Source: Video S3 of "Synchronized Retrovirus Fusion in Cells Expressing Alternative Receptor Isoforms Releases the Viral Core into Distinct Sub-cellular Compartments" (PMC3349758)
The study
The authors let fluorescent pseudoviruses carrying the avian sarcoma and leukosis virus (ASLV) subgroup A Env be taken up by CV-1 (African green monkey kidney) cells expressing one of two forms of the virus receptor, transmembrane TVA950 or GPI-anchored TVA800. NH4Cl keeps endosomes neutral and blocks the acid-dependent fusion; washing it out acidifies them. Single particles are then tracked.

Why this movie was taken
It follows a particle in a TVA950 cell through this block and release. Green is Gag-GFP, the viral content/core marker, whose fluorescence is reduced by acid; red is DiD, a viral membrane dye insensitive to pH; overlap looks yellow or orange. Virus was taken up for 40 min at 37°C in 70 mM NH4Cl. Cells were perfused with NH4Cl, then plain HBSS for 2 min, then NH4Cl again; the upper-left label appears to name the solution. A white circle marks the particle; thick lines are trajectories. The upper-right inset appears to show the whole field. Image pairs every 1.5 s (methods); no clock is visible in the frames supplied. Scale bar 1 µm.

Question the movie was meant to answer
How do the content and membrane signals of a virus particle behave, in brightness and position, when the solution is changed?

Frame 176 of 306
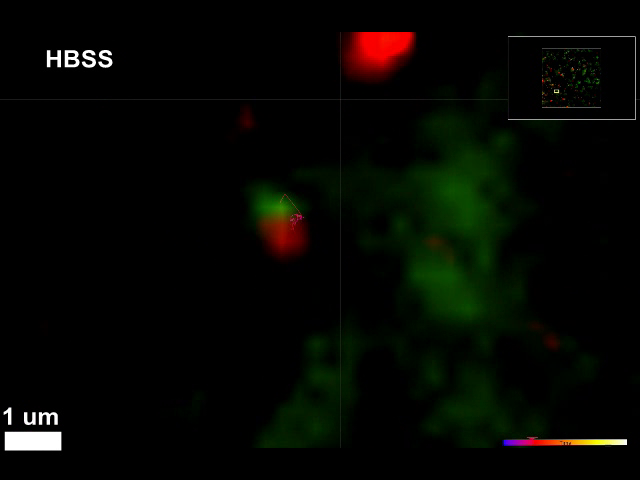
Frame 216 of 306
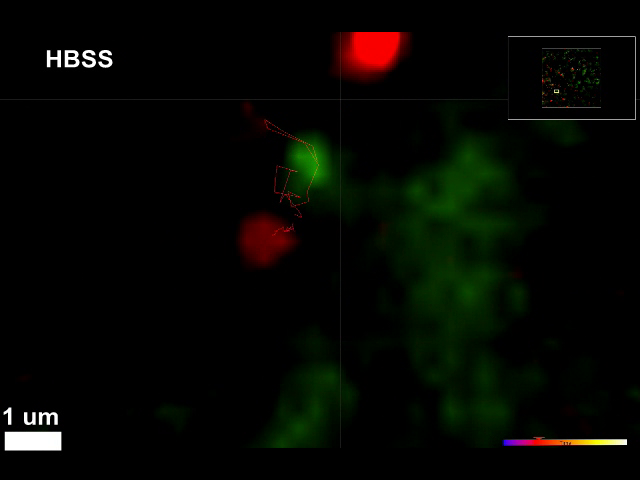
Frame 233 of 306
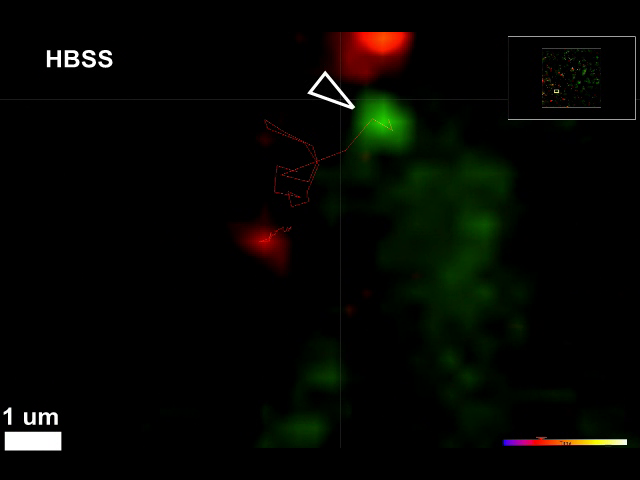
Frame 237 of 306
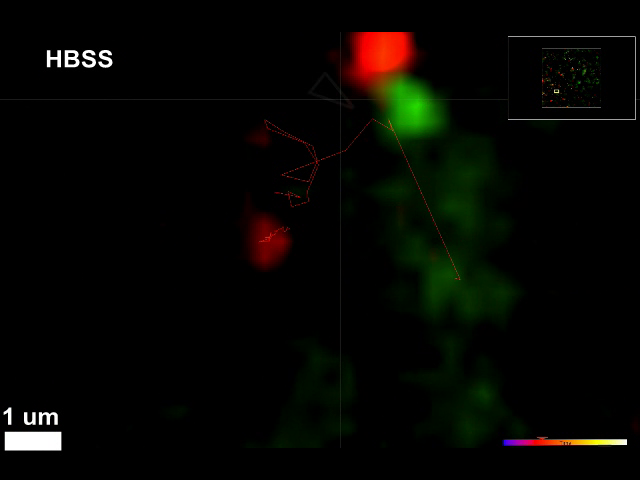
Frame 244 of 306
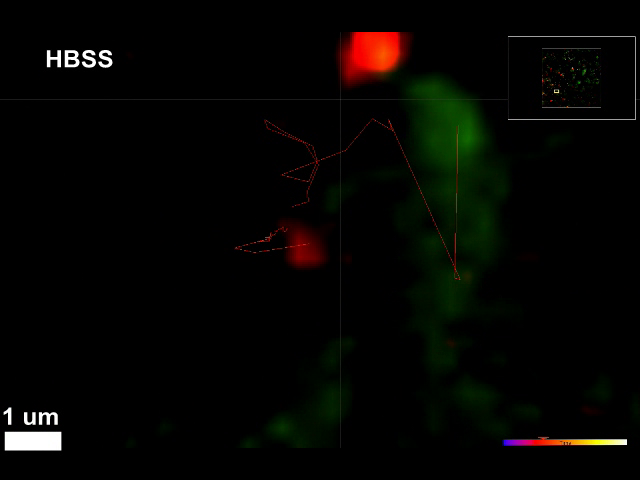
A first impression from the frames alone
The content marker leaves the viral membrane marker and brightens while the wash is still on, with no sustained in-place recovery first. Seen: after dimming with DiD retained, Gag-GFP appears beside DiD at about frame 174, stands clear by frame 183, and is brighter at frames 233-237 than at frames 175-176, all under the HBSS label. Established: Gag-GFP is dimmed by acid, and ASLV Env fuses in response to acid. Inference: the core was delivered into a near-neutral compartment, most simply the cytosol, and not into a closed acidic intralumenal space. A brief pore stage with the core still in place seems short or masked, so pore enlargement may have followed opening quickly. Better focus could explain part of the brightening.

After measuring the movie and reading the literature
Virus core leaves endosome; late brightening probably mistimed
In one movie of one particle, a fluorescent virus core splits from its membrane during the ammonium wash-out and is then slightly brighter, as the authors reported, but its later doubling in brightness starts together with that of one neighbouring quenched particle, so ammonium may already have returned although the on-screen label still said HBSS.

The cause of the brightening cannot be tested here: there are no z-stacks, no pH reading in this cell, no fusion-inactive Env and no second TVA950 separation movie. What follows is one particle.

The reader saw a virus core leave its endosome and brighten while the wash was still running, and inferred delivery to near-neutral cytosol. The separation is real. GFP at the DiD spot falls steadily with no rebound (rho -0.92). Green moves off-centre at frame 174, stands clear by 179-183, and later none remains on the membrane spot. Separation appears in 1 of 3 other movies, the TVA800 cell of S4.

The brightening has two parts. On separation the core is about 1.5 times brighter (30-43 to a median of 54), then flat to about frame 221. At 229-236 it doubles. The reader's comparison of 233-237 with 175-176 rests on that second part.

The second part may not be a wash event. One neighbouring red particle has no green at 204-226, then regains it at 229-231. Labelled washes in S1 and S2 last 143 frames, against 160 in S3; from GFP drop to recovery S1 gives 147 frames and S3 143-145. I infer that ammonium returned near 229 and the label at 252 is late, about 70%. Several results weaken this. It is one neighbour, whose green had reached 22 earlier in the wash. A second particle is still turning yellow at 284-294. The diffuse cell signal is a loose clock. Fig 2B plots a rise before the return line. Focus swings are as large as the effect.

So cytosolic delivery is plausible but not shown by this movie. The step on separation favours it, though leaving the endosome's focal plane could contribute. The doubling resembles the TVA800 core, which brightens around ammonium return. Pore lifetime is untested, since the in-place fall fits both quenching and loss of free GFP.

The main claim is the paper's own. It cites video S3, plots this particle in Fig 2B, and draws the same conclusion from 11 of 14 TVA950 events. It also shows an exception, further examples and recovery without full separation. What remains is a caution about one label, which does not overturn the group evidence. Figs 1 and S6 were not opened.

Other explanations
1. Cytosolic pH recovery during the wash (authors). For: step 1; Fig 2B plots a rise before the return line, which speaks against my late-label reading if plot and movie align. Against: plateau at 174-221, main rise with the neighbour. About 50% for step 1; about 20% as main cause of step 2.
2. Ammonium return with a late label, main cause of step 2: about 65%. For and against as above.
3. Focus. For: image-to-image swings as large as the effect, single focal plane held by automatic focus, diffuse cell signal changing at the same time. Against: four consecutive high images, none as high in the 22 before. Contributes about 50%, alone about 15%; could also make step 1.
4. Release into an intralumenal space. For: 3 of 14 TVA950 events in the paper (Fig S7), and likeness to S4. Against: step 1 while endosomal pH should fall. About 30%.
5. Chance crossing of two particles. Against: GFP leaves the DiD spot as the green spot emerges. About 3%.
6. Pore opened well before separation. The in-place fall fits quenching or loss of free GFP, so pore lifetime is untested; the reader's 'pore enlargement followed quickly' is not shown.

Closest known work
PMC3349758 (opened): same particle, same claim, same inference. Left over: only the remark that the movie's main brightening coincides with one neighbour's recovery before the label. PMC3024281 (opened, passages): same group and Env/receptor pair, small long-lived pores in natural entry; no separated-core brightening in the passages read. PMC4065388 (opened, passages): later ASLV tracking, cites the 2012 result. PMC3739801 (search abstract only, not opened): HIV-1 fusion and raised intraviral pH.

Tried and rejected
Automatic green tracking lost the core near 224 and 239-251; hand-checked anchors used. First GFP/DiD ratio used the wrong column, redone. A check failed on memory. S4 trace in a check locked on to another object and is discarded; S4 numbers are from checks. Spot width did not track peak brightness (rho -0.09), but the disc was too small for a good focus test. Lack of rise at the NH4Cl label first looked like support for cytosol; it loses force if ammonium returned at 229. Comparing the S3 drop-to-recovery interval with labelled washes in S1 and S2 mixed signal and label times; replaced by signal-to-signal and label-to-label comparisons. Seconds are not given: 1.5 s per pair and a 2 min wash do not agree with 57 images. Fig 2B was not digitised.

